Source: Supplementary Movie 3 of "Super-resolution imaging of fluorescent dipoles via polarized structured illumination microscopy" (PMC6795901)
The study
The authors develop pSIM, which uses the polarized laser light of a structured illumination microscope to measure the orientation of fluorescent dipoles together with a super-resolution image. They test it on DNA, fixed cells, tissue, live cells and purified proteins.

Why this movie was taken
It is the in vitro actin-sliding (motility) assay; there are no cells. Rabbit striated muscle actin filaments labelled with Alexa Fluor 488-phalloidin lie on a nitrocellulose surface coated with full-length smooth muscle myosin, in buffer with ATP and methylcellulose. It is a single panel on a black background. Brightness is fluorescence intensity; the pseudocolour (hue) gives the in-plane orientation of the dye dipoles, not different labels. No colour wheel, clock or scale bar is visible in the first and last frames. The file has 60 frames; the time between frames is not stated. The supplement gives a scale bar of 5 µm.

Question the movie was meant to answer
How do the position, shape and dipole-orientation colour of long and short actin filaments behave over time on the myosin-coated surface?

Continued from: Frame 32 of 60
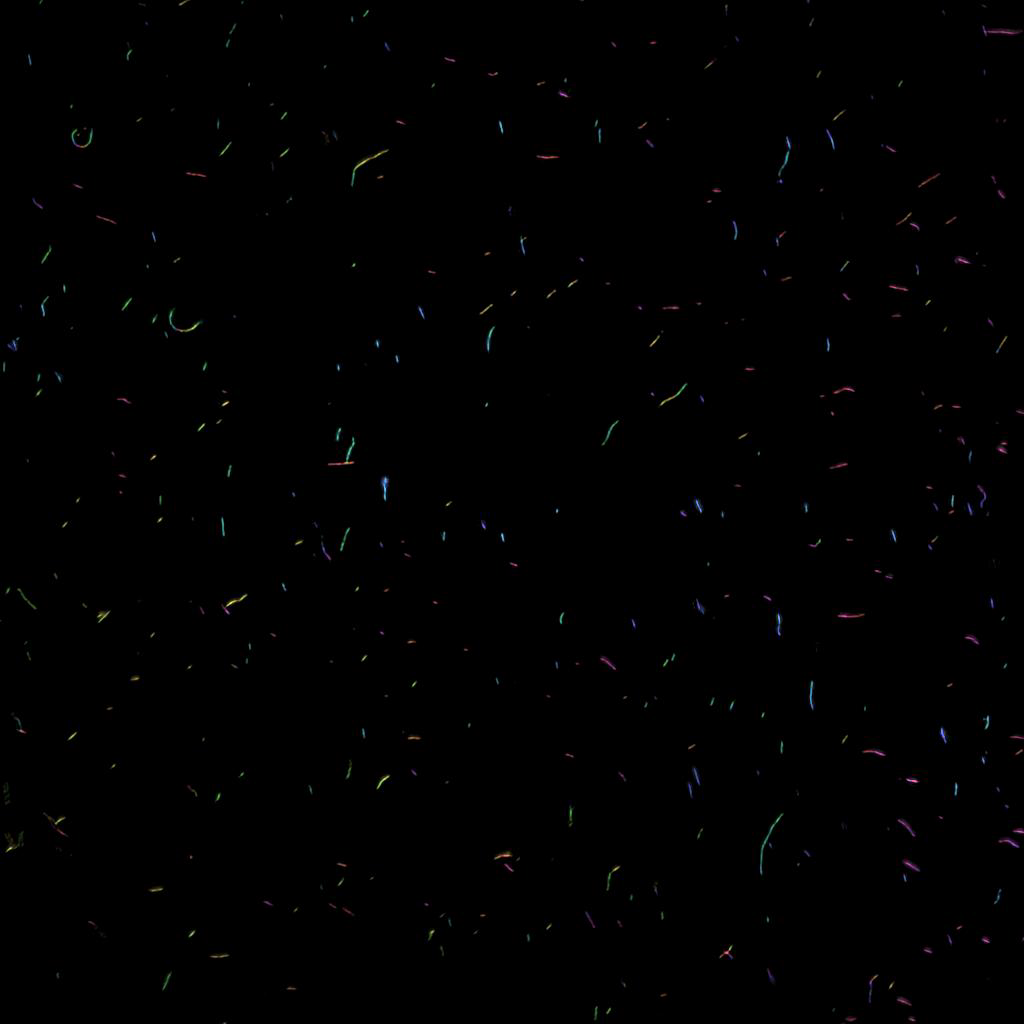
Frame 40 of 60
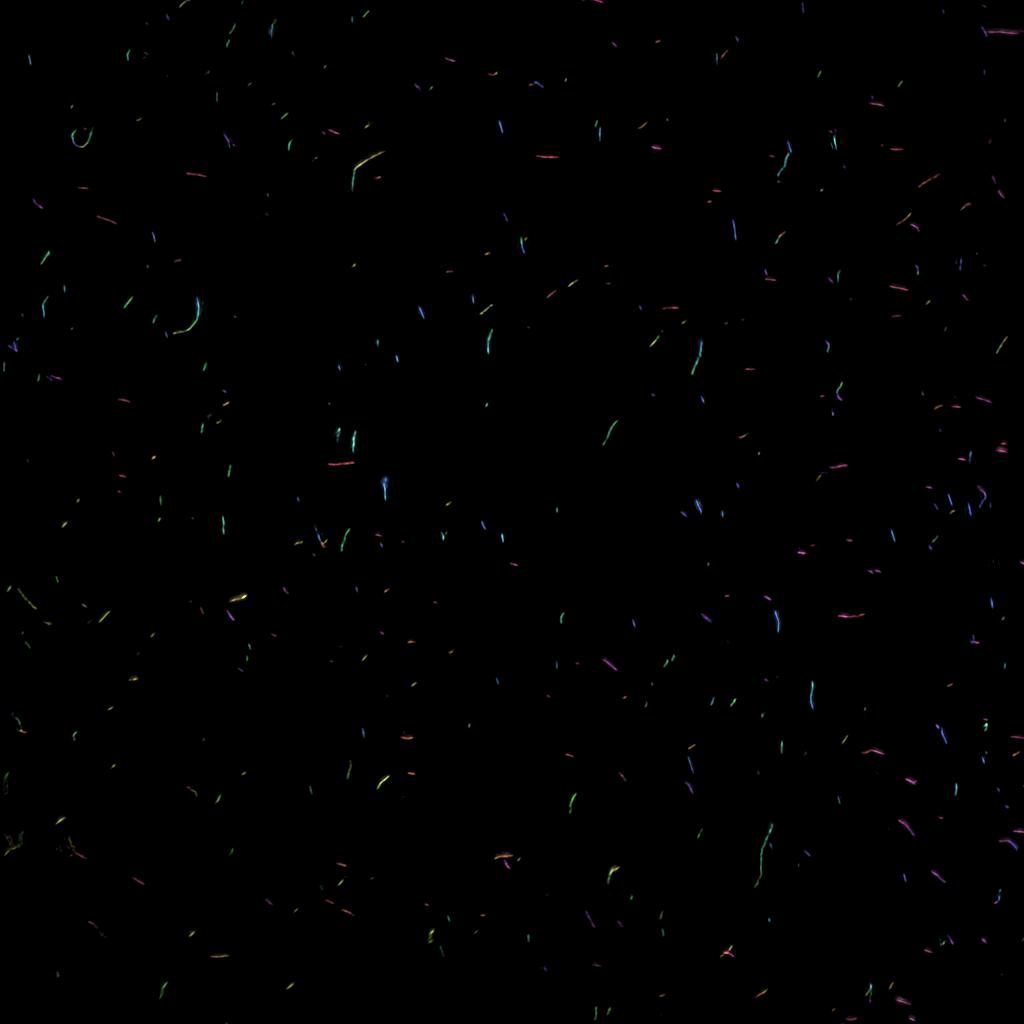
Myosin heads are now carrying two filaments away from their earlier headings without detaching them. The left filament completes a U-turn: having first slid downward, it draws its body out of the U, straightens briefly, then turns its tip upward, with a new dipole orientation at the front and the old one at the rear. Repeated same-sense turns could reflect chance head capture or a preferred bend. Because the U opened as the rear followed, it argues that a freely moving filament need not close into a ring; the held ring probably needed an obstruction too.

The central rod slides steadily upward, and its steeper orientation again spreads from tip to rear. Right of centre, an arched rod turns one end down and pulls the rest around after it. The upper-left filament creeps on through its elbow, its steep arm lengthening as the other shortens.

Near the upper right, a straight filament smears, then swings from shallow to steep within a few frames and stays there beside a small separate spot, suggesting partial detachment and a pivot, or loss of a short fragment. The long lower-right filament creeps on, the mid-left filament clears the held rod, and the wavy filament near the right edge stays buckled.

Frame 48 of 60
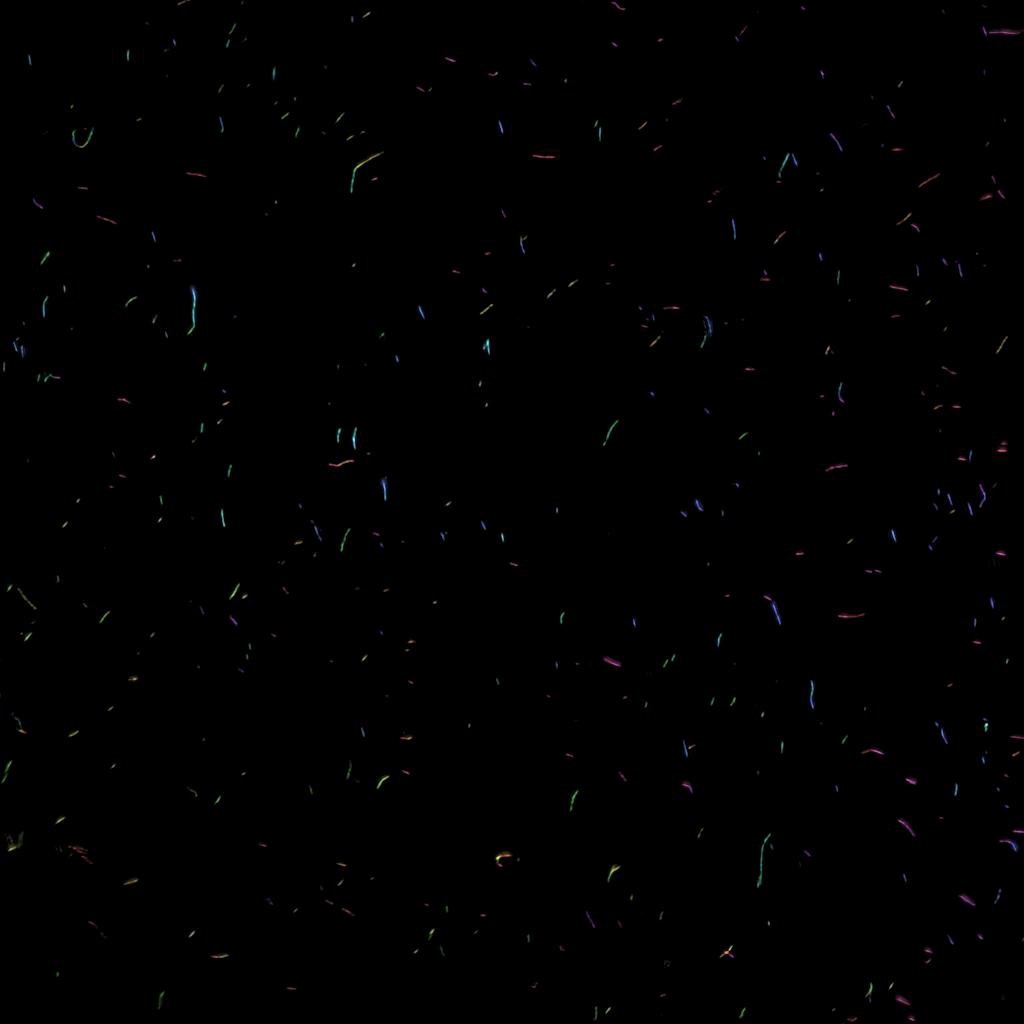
Myosin heads finish pulling the left filament through its U-turn while the central rod loses its guidance again. The left filament's rear feeds steadily through the bend until the body is nearly straight and upright, with its old dipole orientation surviving only at the trailing tip; bending therefore stayed local to the track and was reversible. The central rod first glides upward, straight and almost uniform in orientation. In the last few frames its tip turns to the opposite side, and the front splits into dim strands, probably from motion after heads let go, though breakage is possible.

Held filaments can also change. Above centre, the segment that had slid clear of its partner has stopped, and its upper part folds over into a hairpin with no loss of total signal, so it bent rather than broke. A level rod at mid-left becomes S-shaped without travelling, perhaps buckling between opposed heads. Farther down, a long-held rod abruptly swings steep, leaving a short piece behind, so it broke or was two overlapped filaments.

Near the upper right, the filament that had smeared remains a steep rod, favouring partial detachment there. The ring remains held.

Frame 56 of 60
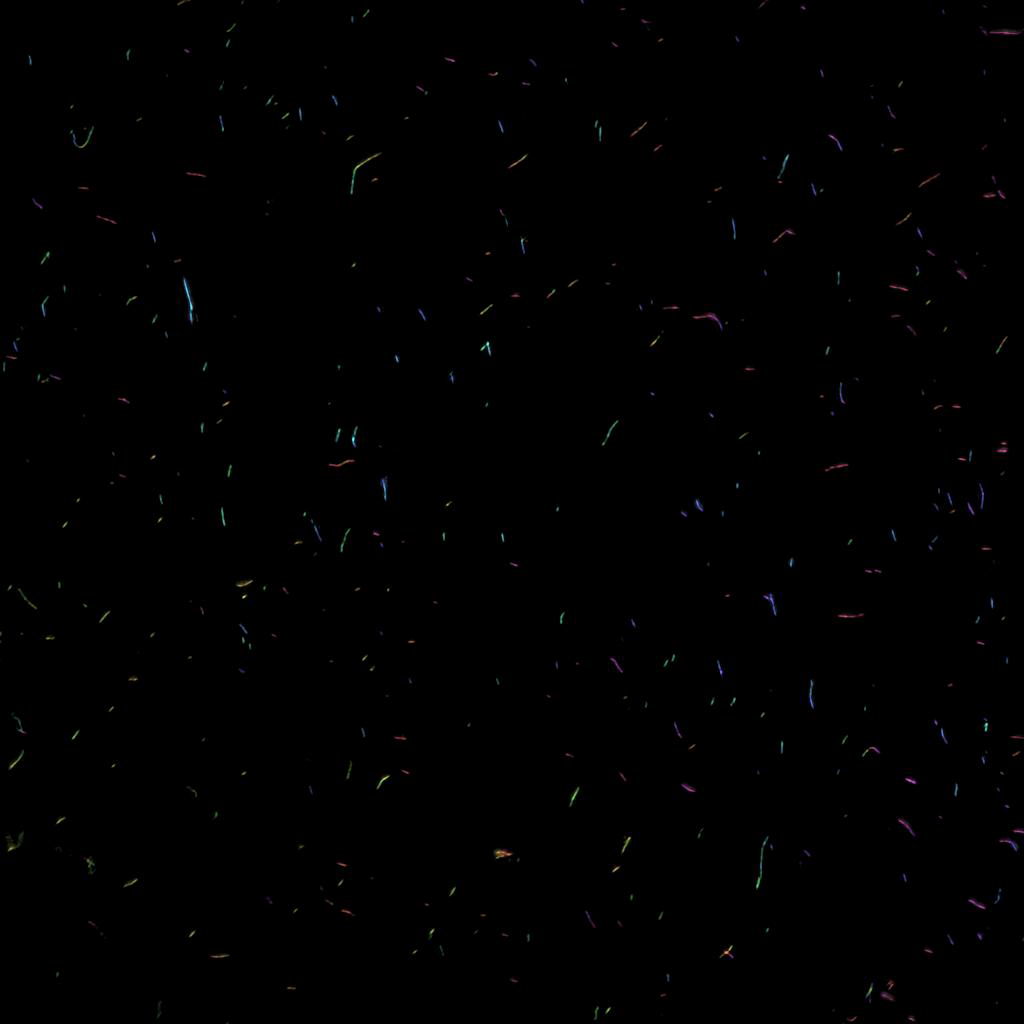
Myosin heads have recaptured the central rod, which returns as one hook, so its split front in the last note was partial detachment rather than breakage. Its tip then stalls for several frames while the body behind closes into a C, probably because rear heads kept pushing against a held front. The C does not open by path-following: the trailing end lets go, showing in its old and new places in one frame, and swings out to the other side. Only then does the tip move on, leaving a level front and a short, steeper tail, each with its own dipole orientation.

The left filament slows while its trailing part kinks aside and wavers, then straightens and glides on, the last of its old orientation gone. Above centre, a level rod slides lengthwise, then tilts with its dipole signal within two frames. Near the right edge, the buckled filament straightens, so its bend was elastic.

At mid-left, the rod that swung steep returns almost to level while drifting more than half its own length from the short piece, so it is no longer tethered there. Below centre, a kinked rod gives way to a longer rod and a short piece, through breakage or separation of two filaments. The ring stays in place, so local attachment still limits motion.

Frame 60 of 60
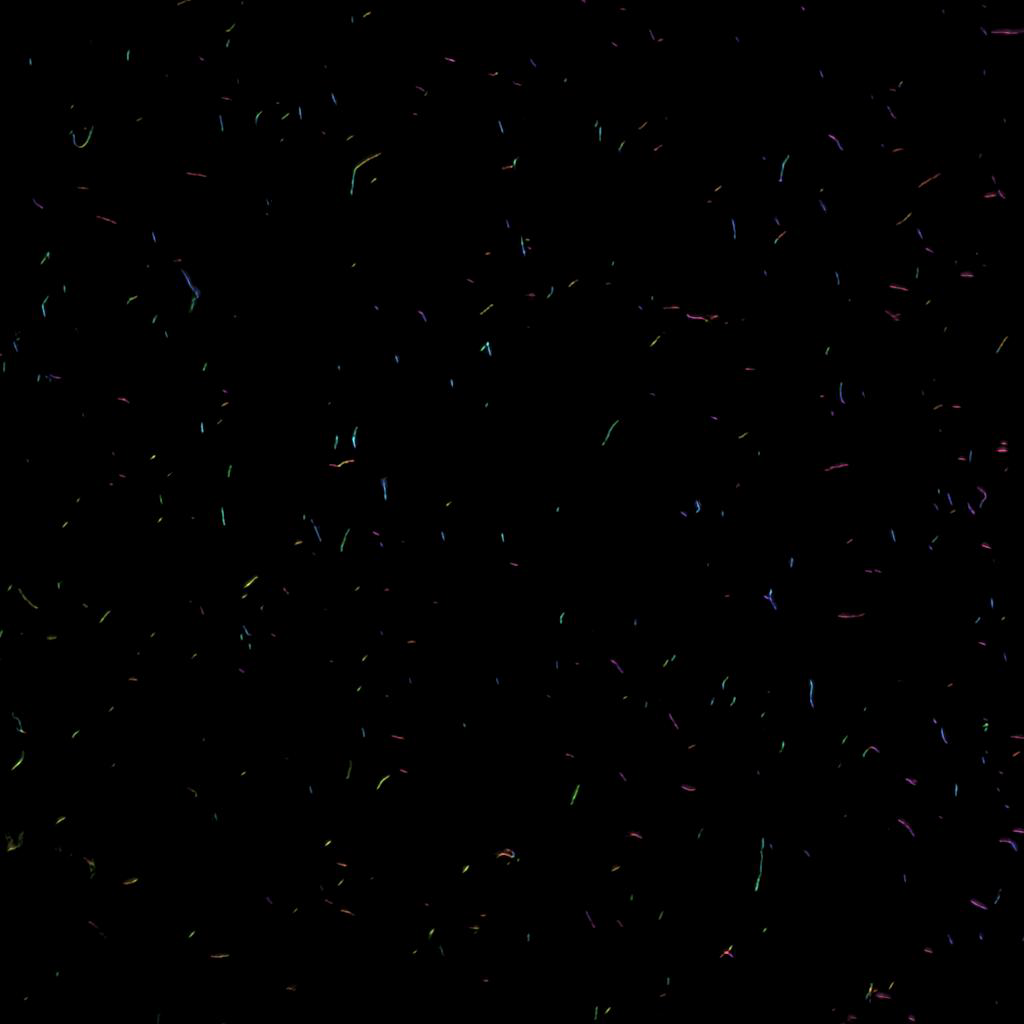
The central rod nears the end of its run: its tip advances while its short steep tail is drawn into line, again as bound heads would guide it, leaving the body almost level with nearly uniform dipole orientation. In the last two frames the tip almost stops, and the rear smears and kinks, perhaps the start of another stall.

The left filament loses its smooth course. Its lower end kinks, its upper part briefly splits into dim strands, and it ends dimmer with a sharp elbow and a different dipole orientation on each arm. Partial loss of heads, with motion during the exposures, is likely, though two separating filaments remain possible. Above centre, the rod that had tilted folds into a hook, perhaps because rear heads push against a held front. Near the right edge, the filament that had straightened curls back toward its earlier bend, which suggests that the same held point stops it twice. The loosened rod at mid-left keeps sliding and tilts again to oblique.

The open ring and the elbow-shaped filament at upper left stay held. More than four in five filaments now barely move over a few frames, so motility has largely run down, while in each bend, pivot or slide the dipole signal still follows the local actin axis, for long and short filaments alike.

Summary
Surface-bound smooth muscle myosin heads bind actin, stroke using ATP energy and release, pushing phalloidin-stabilized filaments along their own axes. The frame interval is unknown, so times are frame numbers. By frame 4, some filaments slid, neighbours in opposite directions, while others stayed held. From frames 7 to 14, the central rod's tip turned and its body followed the same bend, probably guided by bound heads. Its tip stalled around frame 25, folding the rod into a hook and then a smear. It reappeared whole by frame 32, arguing for partial detachment. It slid upward around frame 40, lost guidance near 48, closed into a C, swung its tail free at 53 and was nearly level at 60. The left filament slid downward, made a U-turn and straightened by frame 48, then ended sharply elbowed at 60. Motility ran down: filaments barely moving over three frames rose from about three in five at the start to more than four in five at the end. Some apparent breaks remain ambiguous, because overlapping filaments or motion during exposure could look similar.

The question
The movie answers this clearly in kind, partly in quantity. Long filaments slide and bend, with dipole orientation grading along curves and becoming nearly uniform when they straighten. In the central rod, the change spreads from tip to rear (frames 7–14); in the left filament, it marks the U-turn (frames 25–48). Short filaments slide, pivot or stay held, usually showing one orientation that turns with the rod, as in the pivot at frame 7. Across straight filaments, dipole orientation agrees with the filament axis to within about 15–19° of scatter at the start, middle and end, although the signal of held filaments fades by about a third. The signal therefore tracks the local actin axis. In its steady early runs the central rod advanced about a tenth of its own length per frame; absolute speeds need the timing. From frame 7 on, long and short filaments were held in similar proportions, but there were too few long ones to exclude a modest difference. Dipoles do not reveal polarity.

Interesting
First, filaments switch from sliding to holding. The upper-left filament slid, paused around frames 7–15, slid again to 25, then fed slowly through an elbow and had almost stopped from 40. The field as a whole shows the same drift. Smooth muscle myosin assays elsewhere also score alternating runs and stops (PMC3812040), and ATP-insensitive dead heads are known to obstruct sliding, with blocking actin raising the motile share (PMC6494787). Dead heads, falling ATP or light damage could each explain the run-down; the slowing is fairly certain, its cause is not. Blocking actin, fresh ATP, or a lower light dose would separate them.

Second, the central rod twice hooks and recovers (around frames 25–32 and 48–56). Held tips with continued rear drive probably cause buckling. Above centre, a rod kinked sharply at frame 18 and then parted into two pieces that together nearly match its length; in other assays, filaments usually break at sharp turns (PMC7948409). I am moderately confident. Varying myosin density and imaging faster could relate buckling to the distance between heads.

Third, the tethered ring is not static. Between frames 4 and 13 one arm shortened while the other lengthened by about a sixth of the contour, as if it crept along its own curve. It never closed: its opening was narrowest around 28–31 and widest near 60. Total length stayed nearly constant, arguing against breakage. Heads pulling in a confined turn could do this, but loose swinging tips could mimic it, so confidence is low. End labelling and an ATP-free control would separate these.

